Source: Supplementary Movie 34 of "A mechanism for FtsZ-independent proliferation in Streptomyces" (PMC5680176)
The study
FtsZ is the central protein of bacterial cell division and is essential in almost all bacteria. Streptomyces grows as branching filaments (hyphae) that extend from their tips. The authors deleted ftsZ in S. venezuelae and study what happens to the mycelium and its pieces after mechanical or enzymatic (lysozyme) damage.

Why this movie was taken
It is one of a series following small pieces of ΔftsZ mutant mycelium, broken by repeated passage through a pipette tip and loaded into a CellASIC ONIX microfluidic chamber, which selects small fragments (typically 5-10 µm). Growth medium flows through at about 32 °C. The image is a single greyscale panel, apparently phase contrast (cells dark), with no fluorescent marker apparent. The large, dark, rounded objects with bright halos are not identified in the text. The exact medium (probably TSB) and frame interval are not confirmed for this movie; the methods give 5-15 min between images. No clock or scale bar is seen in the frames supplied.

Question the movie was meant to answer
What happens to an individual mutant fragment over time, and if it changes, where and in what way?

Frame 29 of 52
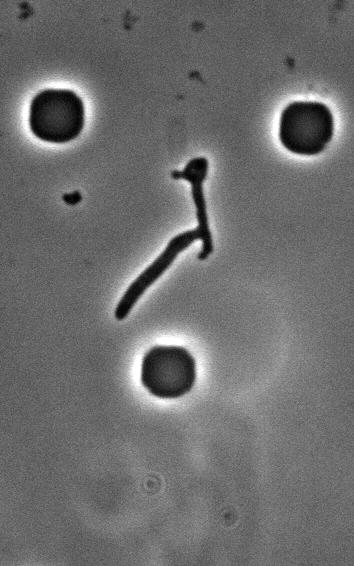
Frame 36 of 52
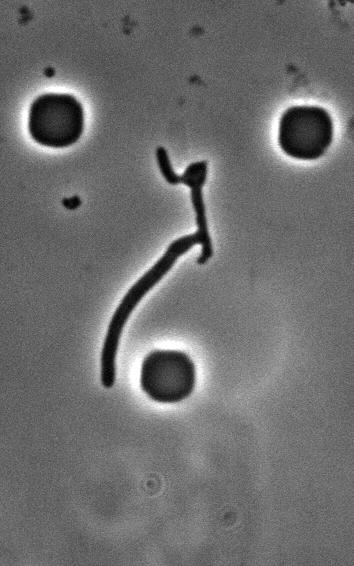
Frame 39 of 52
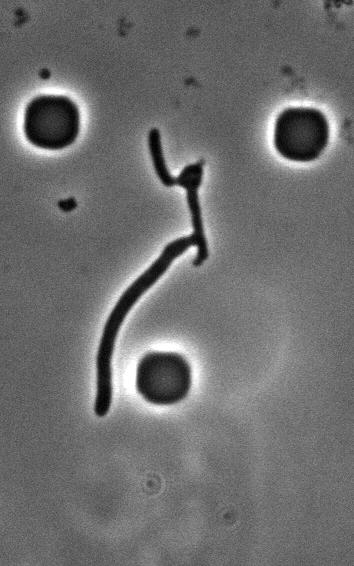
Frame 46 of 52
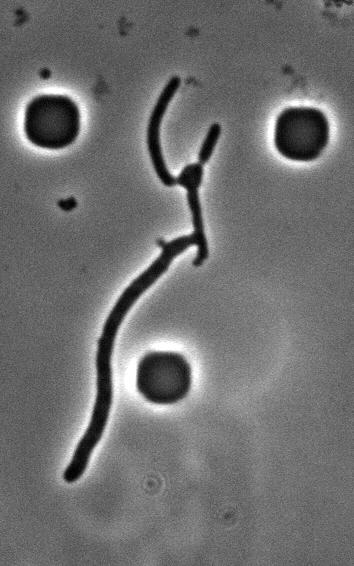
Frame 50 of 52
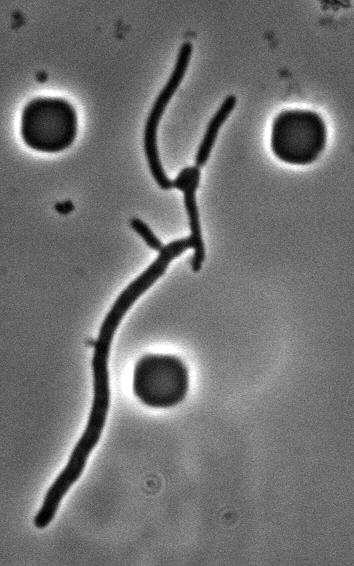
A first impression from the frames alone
New poles repeatedly go from thin neck to bead to wider cylinder, leaving a permanent narrow neck. Seen in frames: each later pole starts as a thin peg, swells into a bead on a narrow neck, then extends as a wider cylinder (second about 27-36, third 39-46, fourth 44-50; the fifth is at the bead stage by 52). The earlier necks never visibly widen. The sequence occurs on old knob wall and on wall made during the movie, so it is not only a feature of damaged wall. The first stub (frames 9-14) also had a club-shaped end on a narrower base. Inference: the growth zone starts very small and overshoots in width before settling, either as DivIVA and synthases accumulate or because turgor inflates fresh wall that is not yet stiff. The background does not explain the bead stage, and it could depend on ΔftsZ, medium or confinement.

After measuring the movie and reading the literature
New branches stay thin-necked, in normal bacteria too
Three of five new branches on a fragment of this thread-forming bacterium started as thin pegs, fattened into a bead and grew on as normal-width tubes on a lasting thin neck, but unmutated bacteria do this too and the paper already reports the narrow branch bases.

What cannot be tested here comes first: this movie has no marker for DivIVA or wall synthesis and no osmotic change, so the cause of the shape is open. The matched wild-type control, a regrowing fragment (Movie 35), shows the sequence only in part: a bead on a stalk, then irregular bulging.

The shapes themselves are real. In one delta-ftsZ fragment with five new poles, three (branches 2, 3 and 4) go from thin peg to bead to wider cylinder; branch 5 reaches the bead at the last frame; branch 1 is a milder version from an existing stub. After drift removal, branch 2 widens from 8.25 to 10 px in frames 30-33 and branch 3 from 5 to 10 px in frames 40-42; branch 4 behaves alike. Necks do not widen in 3 of 3 branches followed. At 5 min per frame widening takes roughly 10-20 min.

The inferred overshoot is weak. Mutant beads exceed later shafts by at most about 1 px, and mature growing tips are just as wide. A bead is therefore probably a short piece of tube of ordinary tip width. Against this, branch 1 has a swollen stretch, and in 2 of 2 measured wild-type branches the base stays about 1-1.5 px wider than the shaft.

Wild-type hyphae from spores (Movie 27) show the same order in 2 of 2 fully measured branches: outer width 4 to 10 px and 4.5 to 9.5 px, with necks of about 0-5 px. By eye, at least two other wild-type branches have a weaker bead, so the bead stage is not uniform. About three side branches in mutant Movie 33 look alike, unmeasured. Loss of FtsZ is not needed; whether it changes the degree was not tested.

The paper already reports that hyphae narrow at branch sites to about half the mature diameter in both strains, and that regrowth starts from branch-like constrictions, illustrated in Fig. 3d,e and Supplementary Figs 6 and 7. Membrane stain makes pure halo unlikely, although it may exaggerate the necks.

The best account is ordinary branching: a small new growth zone leaves a thin collar and then grows to tip size. DivIVA at nascent branches and lateral foci that grow before branching fit, but that link is inference. What is left as new is only the timed widening, counted in a few branches.

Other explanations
Turgor inflation of soft new wall with overshoot: about 20%. For: round bead; branch 1 swelling; in wild type 2 of 2 measured bases are about 10 px against 8.5 px shafts; branch 3 bead exceeds its shaft by 0.5-1 px. Against: mutant bead widths match those of mature growing tips and branches 2-4 rise to a plateau. Osmolarity not varied.
Delta-ftsZ-specific cause: below 5%. Against: same order in 2 of 2 fully measured wild-type branches, and the paper measures equal narrowing in both strains. A difference in degree between strains was not tested.
Damage or fragment effect: about 5%. Against: Movie 27 hyphae come from spores; branches 4 and 5 arise on wall made during the movie. Caveat: Movie 27 receives lysozyme pulses whose timing I did not check; no lysis was visible up to frame 120.
Halo or focus artefact as the whole account: about 5%, with some exaggeration likely. Against: membrane stain also shows narrow sites. For: neck grey level fluctuates frame to frame.
Later closing of the neck: about 5%. For: branch 3 neck pales from 55 to 90. Against: branch 2 pales to 71 at frame 46 then returns to 49.

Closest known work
PMC5680176 (source, opened): nearest. Same narrow branch base, measured in both strains; static, used to explain sealing. Left as new: only the timed widening above a neck that does not widen.
PMC3297577 (opened, passages): lateral DivIVA foci grow, then start a branch; the passages returned concern branch position, not branch width or neck.
PMC13432765 (opened, passages): lateral DivIVA complexes precede branches, excess DivIVA swells tips; no neck time course in the passages read.
PMC6644302 (not opened): DivIVA and shape from scratch in mycobacteria; a lead only.

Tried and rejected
Large overshoot of width: not found in branches 2-4, though up to 1 px is not excluded, and wild-type bases are 1-1.5 px wider than shafts. Delta-ftsZ specificity: not supported. Progressive neck closure: branch 3 pales, branch 2 fluctuates; not claimed. Drift: rigid, two pillars agree; no frozen or jumped frames. Tracing failed at peg stages (branch 2 frames 25-29, some early wild-type frames) and those values were discarded. The wild-type printout was cut off during W3, so W3, W5 and the focus check are not used; focus was judged by eye only. Mutant Movie 33 and wild-type fragment Movie 35 were not measured.

